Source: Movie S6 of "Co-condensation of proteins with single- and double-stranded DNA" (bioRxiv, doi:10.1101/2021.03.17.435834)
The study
The authors hold single lambda phage DNA molecules between polystyrene beads in optical traps, expose them to the purified protein FUS (Fused-in-Sarcoma) in a microfluidic chamber, and use confocal fluorescence imaging to ask how protein and DNA behave together. No cells are involved.

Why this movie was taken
It tests two double-stranded DNA molecules at once. Three streptavidin-coated beads (bead size 4 µm) sit in three traps; two DNA tethers share one bead, giving an L-like layout. One bead is moved by the operator, repeatedly towards and away from the opposite tether. The protein is full-length FUS tagged with EGFP, 100 nM according to the main text; the grey signal reports FUS-EGFP, and no DNA dye is mentioned. The buffer is 70 mM KCl, 10 mM Tris, pH 7.4, at 28 °C. Single panel; the printed clock runs from 0 to 508 s, about one frame every 4 to 5 s. A scale bar is drawn but its length is not stated.

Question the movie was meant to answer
In the presence of FUS, do two separate double-stranded DNA molecules affect each other when brought close together, and what happens when they are moved apart?

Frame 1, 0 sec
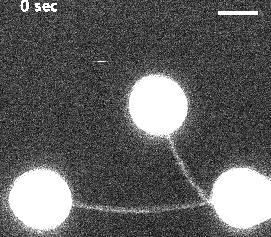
The system is a purified one: two lambda phage double-stranded DNA molecules, each held between trapped beads and sharing one bead, bathed in FUS-EGFP. FUS is an RNA- and DNA-binding protein that is recruited to DNA damage in cells. Its RGG-rich and folded domains contact nucleic acid, while its disordered, prion-like N-terminus supports weak, multivalent attraction between FUS molecules. FUS on DNA should exchange with the dilute pool, and FUS coats on two molecules could, in principle, stick to each other. Moving the free bead tests whether that attraction can bridge separate DNAs, and whether force can undo it.

At present FUS already decorates both DNAs: with no DNA dye reported, the tethers are visible only because FUS-EGFP is enriched on them above the solution. The coat is faint and fairly continuous, without a distinct bright focus that would suggest a local condensate. The two DNAs differ in slack. The 4 µm beads look about 6 µm wide because of glare; allowing for this, the movable DNA spans about 8.5 µm, half of lambda's 16.5 µm contour, whereas the opposite DNA spans about 16 µm and is nearly fully extended. Their smooth bowing in a similar direction probably reflects fluid drag. The DNAs stay separate along most of their length and converge only at the shared bead, where glare hides the last micrometre and any short bridged stretch.

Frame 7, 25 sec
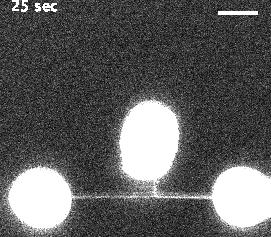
FUS now appears to zip the two DNAs together, starting from the shared bead. While the free bead stayed put, the tethers met only at that bead. Once it approached, they merged into a Y with a brighter common stem, roughly 2.5 µm visible at 21 s and 5.5 µm at 25 s. Slack alone would leave two loose curves, so the sharp junction and collinear stem argue for attraction along the DNA. Probably many weak FUS–FUS contacts, or FUS molecules touching both DNAs, gain energy as more length pairs, drawing in slack from the movable DNA until tension in the unpaired arms balances it. The brighter stem is expected from two superimposed FUS coats; extra recruitment cannot be told.

The free bead moved during the 25 s scan, so the junction's exact position is approximate. Both tethers lost their smooth bow before the bead approached, which supports earlier drag that then eased, though FUS-generated tension could contribute.

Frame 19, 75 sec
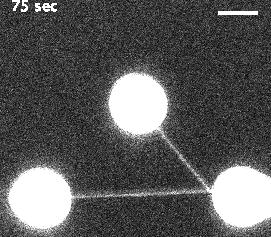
FUS adhesion between the two DNAs proves reversible, as withdrawing the free bead peels them apart. The paired stem is about 5.5 µm around 42 s, after the bead has come up close to the opposite tether, then shortens to about 3.7 µm by 67 s as the bead creeps away. It is almost lost between 67 and 75 s, during a faster withdrawal, and the DNAs now meet only at the shared bead.

The junction retreats with the bead and tilts the opposite tether toward it, so the FUS contacts carry force. Stem loss nearly matches arm growth: the moved DNA's path, arm plus stem, lengthens only from about 9 to 10.5 µm. Unzipping, more than stretching, therefore feeds the arm. At little more than half its contour length, the moved DNA's tension is probably well below a piconewton if it behaves like bare DNA, consistent with weak contacts breaking one after another at the fork.

Both DNAs keep continuous FUS coats, so separation did not strip them; loss of some FUS with rapid rebinding remains possible.

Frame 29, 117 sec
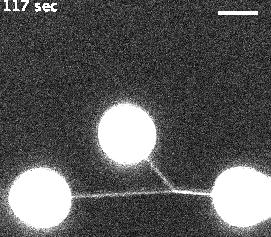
FUS re-zips the same two DNAs, so adhesion survives a full cycle of pulling and release. The arms stay open while the free bead withdraws further, then shifts sideways, with the moved DNA spanning about 12 µm near 96 s. As the bead returns, a short paired stretch of about 0.8 µm is discernible at the shared bead by 109–113 s. By 117 s it is a bright stem about 3.8 µm long, so most growth comes with the last approach, within about 4 s. The moved DNA's total path, arm plus stem, falls to about 10 µm: lower tension probably lets FUS contacts close again, balancing the pull at the fork. The opposite DNA still bends up at the junction, showing that those contacts bear load.

While open, the DNAs still met at one spot on the shared bead, which shifted toward the free bead. The bead may have rotated, or a tiny FUS-bridged seed may have remained, so complete separation is unproven. Such a seed, or simply close anchorage, would favour fast re-zipping.

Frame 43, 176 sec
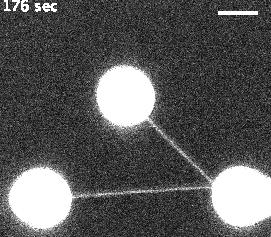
FUS zips much of the accessible length of the two DNAs together, then releases it, much as in the first cycle but with a lag. As the free bead approaches, the paired stem grows from about 3.8 µm to 5.7 µm at 126 s and 7 µm by 138 s. On withdrawal it shortens to 5.3 µm at 155 s and 2.1 µm at 168 s, then to 1.1 µm at 172 s with the bead held still, and no stem is visible by 176 s.

Until 155 s, the moved DNA's arm plus stem stays near 10 µm, so length passes between paired and unpaired states at roughly constant extension. That fits a steady adhesion energy per paired length setting DNA tension. At matching bead positions, however, the stem is about 5.7 µm closing (126 s) and 6.6 µm opening (143 s). Together with the continued unzipping at rest, this suggests FUS contacts release more slowly than the bead moves. The path reaches about 11.5 µm as the stem is lost.

The DNAs now reach the edge of the shared bead's glare a little apart but still converge toward a point hidden within it, so a short FUS-bridged seed remains possible. Both keep their FUS coats.

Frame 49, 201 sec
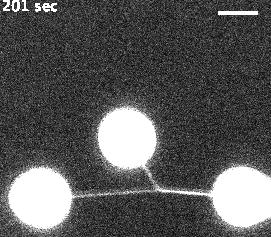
FUS zips the two DNAs together for a third time, and the stepwise approach shows that pairing follows bead position rather than waiting time. The DNAs stay open while the free bead rests until 180 s. A first step closer yields a stem of about 1.5 µm by 184 s, which barely changes while the bead pauses to 189 s. The next step brings it to about 2.9 µm, again stable from 193 to 197 s, and a larger step to about 5.3 µm by 201 s.

These plateaus support the earlier idea of force balance: FUS contacts apparently close within one frame interval, then stop where DNA tension offsets adhesion. Slow FUS recruitment would instead let the stem keep growing during pauses, though 4 s holds could miss slow creep. The moved DNA's arm plus stem shortens modestly, from about 10.7 to 10.3 µm, so stem growth comes mainly from its arm. FUS adhesion shows no obvious loss with repeated cycling.

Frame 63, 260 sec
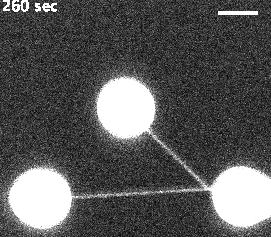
FUS completes a third zip–unzip cycle, and pairing proves reversible but easier to keep than to form. As the free bead approaches, the paired stem lengthens from about 5.3 µm to 6 µm at 210 s and roughly 7 µm when the bead comes up to the opposite tether at 222 s. On withdrawal it shortens to about 6.7, 5.7, 4.3 and 3.2 µm at 231, 239, 243 and 252 s, and is almost gone by 260 s.

The moved DNA's arm plus stem stays within about 10–11 µm, so FUS contacts again exchange paired for unpaired DNA without much stretching. Near full closure the two directions nearly agree, with about 5.3 µm closing and 5.7 µm opening. Farther out they do not: at nearly the same bead position the stem is about 2.9 µm closing (193–197 s) but 4.3 µm opening (243–248 s). Between 252 and 256 s it also shrinks, from about 3.2 to 2.4 µm, with the bead at rest. Contacts therefore probably form quickly but break slowly, giving clear hysteresis.

At 260 s the DNAs converge just outside the shared bead, the opposite one tilted toward the free bead. That keeps a small residual FUS bridge possible, although close anchorage or bead rotation could look similar. Both FUS coats persist.

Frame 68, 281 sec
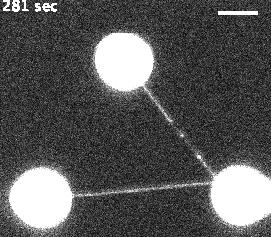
The two DNAs show no visible paired stem as the pull increases, and the FUS on the pulled DNA becomes uneven. After resting until 264 s, the free bead withdraws stepwise. The DNAs meet at the shared bead at first, but by 277–281 s they reach the edge of its glare several tenths of a micrometre apart. Their lines still converge toward a point hidden in that glare, so a short residual FUS bridge cannot be excluded. Both tether ends have shifted toward the free bead, which supports rotation of the shared bead.

The moved DNA's path grows from about 11 to 12.5 µm by 277 s, then to 14 µm by 281 s. Only then do bright FUS spots appear on it. The third nearest the free bead keeps a dense, even coat, while the rest dims between spots; the opposite DNA stays evenly coated. At this length, still short of the 16.5 µm contour, tension has probably begun to open part of a FUS-condensed strand, leaving clusters that hold locally bridged DNA; clusters binding from solution remain possible. The free bead had largely stopped before the strand itself was scanned, so motion is an unlikely cause, but whether the spots persist is the key test.

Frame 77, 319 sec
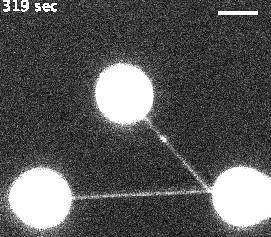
FUS patches on the pulled DNA prove real but mostly reversible, and one outlasts relaxation. All three persist at 285 s, when the free bead rests at nearly the same extension, so bead motion during the scan cannot explain them. The strand is then drawn to about 18 µm by 294 s, beyond lambda's 16.5 µm contour and near the onset of overstretching, which needs 60–70 pN in bare DNA (PMC4081069). Three spots remain, separated by DNA whose coat has dimmed to about a third. That far exceeds thinning by the 1.3-fold lengthening, so FUS has probably left the taut stretches or gathered into the spots. They may hold looped double-stranded DNA, as their appearance at 14 µm suggests, with peeled single strands added at full stretch; FUS clusters form on such strands when a single lambda DNA is overstretched. The evenly coated opposite DNA, at unchanged span, argues against general aggregation.

As the bead returns, two spots are gone by 302 s and a more continuous coat reappears, perhaps as strands re-anneal, slack DNA recondenses or FUS redistributes. The surviving spot stays roughly a third of the way from the free bead as the span shortens from about 15.5 to 11.5 µm, as expected for a DNA-bound cluster.

By 319 s the DNAs converge again at the shared bead, without a clearly resolvable stem, so re-pairing remains uncertain.

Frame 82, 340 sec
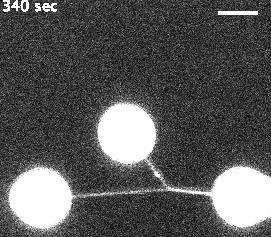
FUS pairs the two DNAs again after the hard stretch to about 18 µm, so even pulling past the contour length did not remove their ability to adhere. While the free bead rests until 327 s, the DNAs meet only at the shared bead. A step closer produces a stem of about 3.2 µm by 331 s, unchanged at 336 s, and a further approach brings it to about 4.4 µm by 340 s. This repeats the earlier plateaus, again favouring FUS contacts that close quickly until DNA tension balances them.

The moved DNA's arm plus stem shortens from about 12 to 11, then 10.3 µm, so the stem grows mainly by consuming its arm. The opposite DNA bends at the fork, showing that the renewed contacts bear load.

The surviving FUS spot stays on the unpaired arm, now roughly 1.5 µm ahead of the fork. Pairing therefore starts away from it and does not need it as a nucleus. Its persistence at low extension suggests a more stable cluster, perhaps holding looped DNA.

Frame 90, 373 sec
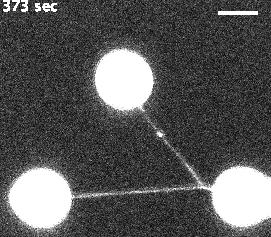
FUS pairs the two DNAs once more and yields to pulling, now with the bound cluster passing through the pairing front. As the free bead approaches and overlaps the opposite tether in view, the stem grows beyond its 4.4 µm at 340 s. After the bead backs off, the stem stays near 5.9 µm at 357 and 361 s, with a bright spot at the fork, where the cluster may stabilise the junction. Its coincidence there could also simply reflect force balance.

Withdrawal returns the cluster to the unpaired arm by 365–369 s, still on the pulled DNA, so any bridge it made to the other DNA was breakable. The stem is then still 4.6–4.9 µm; at a similar bead position in the previous withdrawal (252–256 s) it was only 2.4–3.2 µm. Adhesion thus resists opening more than it did before the hard stretch, perhaps through contacts or DNA rearranged by it. By 373 s, after a large step, the stem is about 1 µm, while the moved DNA's path has risen from about 10 to 13.3 µm. The arm's coat dims as it stretches, while the cluster stays compact.

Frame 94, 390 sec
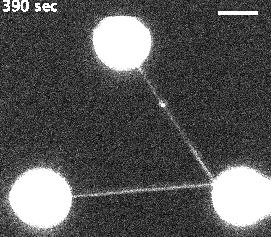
The latest FUS-mediated pairing gives way as the pulled DNA is extended further. While the free bead rests to 378 s, a short visible stem of roughly 1 µm remains, so adhesion still holds against the load. The next step takes the pulled DNA to about 15 µm, and by 382 s no stem is resolved. After a pause there and another step, to about 16 µm and so close to its contour length, the DNAs reach the edge of the shared bead's glare about 0.6 µm apart at 390 s, as they did at 281 s. Their lines still converge inside the glare, so a hidden short bridge is possible; bead rotation may contribute to the gap.

The cluster remains compact, about a third of the way along from the free bead, and moves with the stretching strand as a DNA-bound body would. The coat also stays brighter toward the shared bead, along DNA that was recently paired. FUS may be retained there or may hold more compact DNA. No comparably compact new spots accompany this extension, although three were present by 14 µm in the earlier pull, so extension alone does not reliably reproduce that pattern.

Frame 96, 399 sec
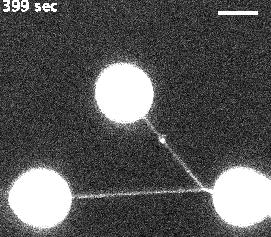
FUS pairs the two DNAs again as soon as the load drops, after an open state that held for as long as the pulled DNA stayed extended. While the free bead rests to 394 s, with that DNA spanning about 16 µm, the two strands still reach the edge of the shared bead's glare roughly 0.6 µm apart. The bead then approaches, and by 399 s they meet at a fork with a bright visible stem of about 0.9 µm. The opposite DNA kinks at the fork, so the new contacts already bear load.

The pulled DNA's arm plus stem is now about 12.4 µm, somewhat shorter than the 13.3 µm that carried a similar stem during the last withdrawal. Tension thus strongly limits how much DNA FUS can hold together, but closing needs a lower load than staying closed. The shared anchorage also shifts back away from the free bead, consistent with bead rotation as tension falls, which would help bring the strands within reach.

The FUS cluster stays compact on the unpaired arm, so pairing again begins away from it.

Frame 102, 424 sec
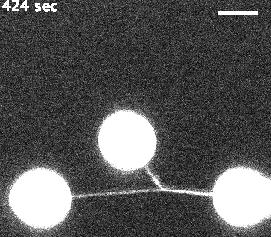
FUS pairs progressively more of the two DNAs as the pulled one relaxes, but the growth is not strictly proportional to bead movement. The stem holds at about 1 µm while the free bead rests to 403 s, reaches about 2.5 µm after a step closer, and stays there through 411 s, as in earlier plateaus. The next step, roughly 0.8 µm, adds no measurable stem by 415 or 420 s, although the pulled DNA's path shortens from about 11.3 to 10.8 µm. A larger approach then takes the stem to about 5.1 µm by 424 s, with the path near 10 µm.

This stall qualifies the simple force-balance picture: the fork may pause where FUS contacts are uneven or some slack is absorbed within the arm, though a small advance could escape detection.

The cluster stays unpaired through 420 s. At 424 s it is probably the elongated bright stretch on the short arm, just ahead of the fork, where recovering coat density or bead motion may blur it.

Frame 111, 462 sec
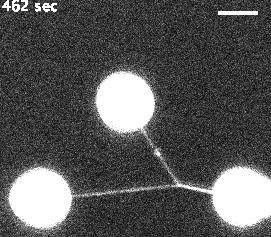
FUS holds the two DNAs together more tenaciously on withdrawal than while they were closing. The stem grows from about 5.1 to 5.7 µm by 436 s as the free bead approaches. It stays near 6 µm at 445–449 s, although the bead has returned slightly beyond its 424 s position. Further pulling shortens it to about 4.8 µm at 453 s and 3.5 µm at 462 s, while the pulled DNA's path rises to about 12.4 µm. At that same path length during closing, at 399 s, the stem was only 0.9 µm.

Pulling history therefore matters as well as tension. The 453 s stem matches that of the preceding withdrawal at the same bead position (365 s) but exceeds the roughly 3 µm seen at 252 s, so the stronger hold arose after the hard stretch and persists. FUS contacts probably rearrange or strengthen after pairing, or break too slowly to keep up.

The cluster, still on the short arm at 428–432 s, reaches the fork by 445 s and may pin it there. By 453 s it is back on the pulled DNA, again breaking any bridge it had made. The stem remains long after the cluster leaves, so pinning cannot be the whole explanation.

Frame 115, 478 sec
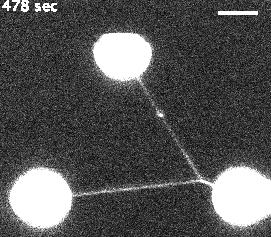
FUS contacts again yield with a delay, because the two DNAs keep unzipping for a few seconds after the bead stops, as they did at 168–172 and 252–256 s. The stem changes little, at about 3.4 µm, while the free bead rests to 466 s. A withdrawal step leaves it near 3.3 µm at 470 s. With the bead at the same position at 474 s, the stem has shrunk to about 2.7 µm. This creep supports contacts breaking too slowly to keep up as one source of the lag.

A larger step leaves about 1.4 µm paired at 478 s, with the pulled DNA's path near 15.6 µm, about 95% of its contour. If it behaves like bare DNA, several piconewtons now pull on the fork, far more than when pairing first opened near 10 µm. In the previous opening, no stem was visible by 15 µm, so adhesion is now holding at greater extension. It may have strengthened after pairing, or simply not yet had time to release.

The coat on the pulled arm thins, more than expected from less DNA per length alone, while the cluster stays compact roughly 40% of the way from the free bead.

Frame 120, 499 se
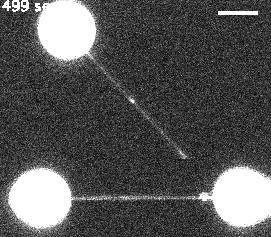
The pulled DNA has lost its mechanical connection, through a strand break or a failed bead attachment rather than further unzipping of FUS contacts. A short visible stem survives the withdrawal: about 1.4 µm at 483 s, 0.8 µm at 491 s and 0.7 µm at 495 s, when that DNA's path is already close to 20 µm. FUS thus seems to hold at extensions beyond the 18 µm at which no stem was visible earlier, although close anchorage could mimic so short a stem.

This length exceeds the 16.5 µm contour and falls in the overstretching range, which takes 60–70 pN in bare DNA (PMC4081069), so force alone is a sufficient cause; a nick from photodamage could have helped.

At 499 s the strand follows its previous taut line, then ends abruptly; a relaxed free end should coil and recoil. The scan probably caught rupture midway, recording the upper part before it and the rest afterwards. The opposite DNA has straightened, confirming load release, and carries a new bright FUS body beside the shared bead. Given the scan rate, recoil and gathering there took under about a second. FUS probably holds recoiled DNA there, either a stub or the whole strand if the free bead's attachment failed. The cluster stays compact, but its fate after rupture is not yet known.

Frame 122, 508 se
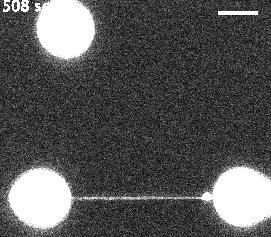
The freed DNA has recoiled and probably collapsed, with its FUS, into the body beside the shared bead. By 504 s no strand or cluster remains between the beads, and nothing visible hangs from the free bead. Failure at or near the free bead's attachment would put the whole strand into the body. A break within the strand is also possible, because a fragment on the free bead could have collapsed into the bead's glare, which hides about a micrometre around it. Either way, the 499 s scan probably caught the release midway.

The body changes from irregular to rounder by 508 s, roughly 1 µm across, with little change in size, and stays beside the shared bead. Without tension, FUS contacts within the strand and to the opposite DNA could compact it; in the same FUS buffer, a lambda DNA with one free end likewise gathers into a bright mass that reels in the strand. Rounding suggests rearrangement but does not prove a liquid state. The opposite DNA remains evenly coated and looks sharper, perhaps because the body has drawn in what little slack it had.

Across the movie, FUS bridged two DNAs reversibly; tension limited pairing, and its loss left apparent co-condensation.

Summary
FUS-EGFP coats two double-stranded DNAs that share a bead (0 s), one slack and one nearly fully extended, and acts as a weak, renewable adhesive between them. When the free bead approaches, the DNAs zip from the shared bead into a brighter common stem (21–25 s). Many weak FUS–FUS contacts, or FUS touching both DNAs, probably gain energy as more length pairs, until tension in the unpaired arms balances them. Withdrawal reverses this: stems grew around 25, 117, 201, 331 and 399 s, and were lost or almost lost by about 75, 176, 260 and 382 s, while both coats persisted.

Closing followed bead position in quick steps, but opening lagged behind it from the second cycle on (143–172, 243–256 s), and more so later (365–478 s). Stretching to 14–18 µm revealed FUS spots on the pulled DNA (281–298 s); one cluster outlasted relaxation. During the last withdrawal that DNA was pulled to about 20 µm, past its 16.5 µm contour, and gave way (499 s). It apparently collapsed with FUS into a rounded body beside the shared bead, while the opposite DNA remained coated (504–508 s).

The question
The movie answers this clearly for behaviour and partly for mechanism. In FUS, two double-stranded DNAs brought close together adhere along micrometres of their length, up to about 7 µm. The Y-shaped fork, bright stem and bent opposite tether show load-bearing contact (25, 138, 340 and 424 s). Moving them apart unzips the stem, and they can pair again (75, 176 and 390 s, then 399 s). Complete separation is unproven even at 281 and 390 s: the strands still converge within the shared bead's glare, which hides about the last micrometre.

There is no FUS-free control here, no force readout, and only one pair of DNAs, so FUS as the cause, contact strength and generality need other data.

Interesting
First, pairing was harder to undo than to form, and became more so. At matched bead positions the stem was 2.9 µm closing (193 s) and 4.3 µm opening (243 s); later, at the same 12.4 µm path, it was 0.9 µm closing (399 s) and 3.5 µm opening (462 s). It kept shrinking while the bead rested (168–172, 252–256, 470–474 s). The extra tenacity appears after the hard stretch at 294–298 s. Slow contact breakage is fairly sure; whether contacts mature or the stretch altered the DNA is not known. Varying paired time, pulling speed and maximum extension independently, with force recorded, would separate these.

Second, one FUS cluster persisted from about 281 to 499 s, resisted stretching to about 20 µm, and came off the fork on the pulled DNA. It may hold looped double-stranded DNA, single strands peeled near overstretching, or a stable aggregate; I am confident it is DNA-bound, not which. Photobleaching recovery, stepwise force drops and a salt wash could tell.

Third, the released DNA probably co-condensed with FUS into a rounded body (504–508 s), within about a second of rupture. I am moderately sure. Deliberate cutting with a DNA dye present, then fusion or recovery tests, would check its content and fluidity.

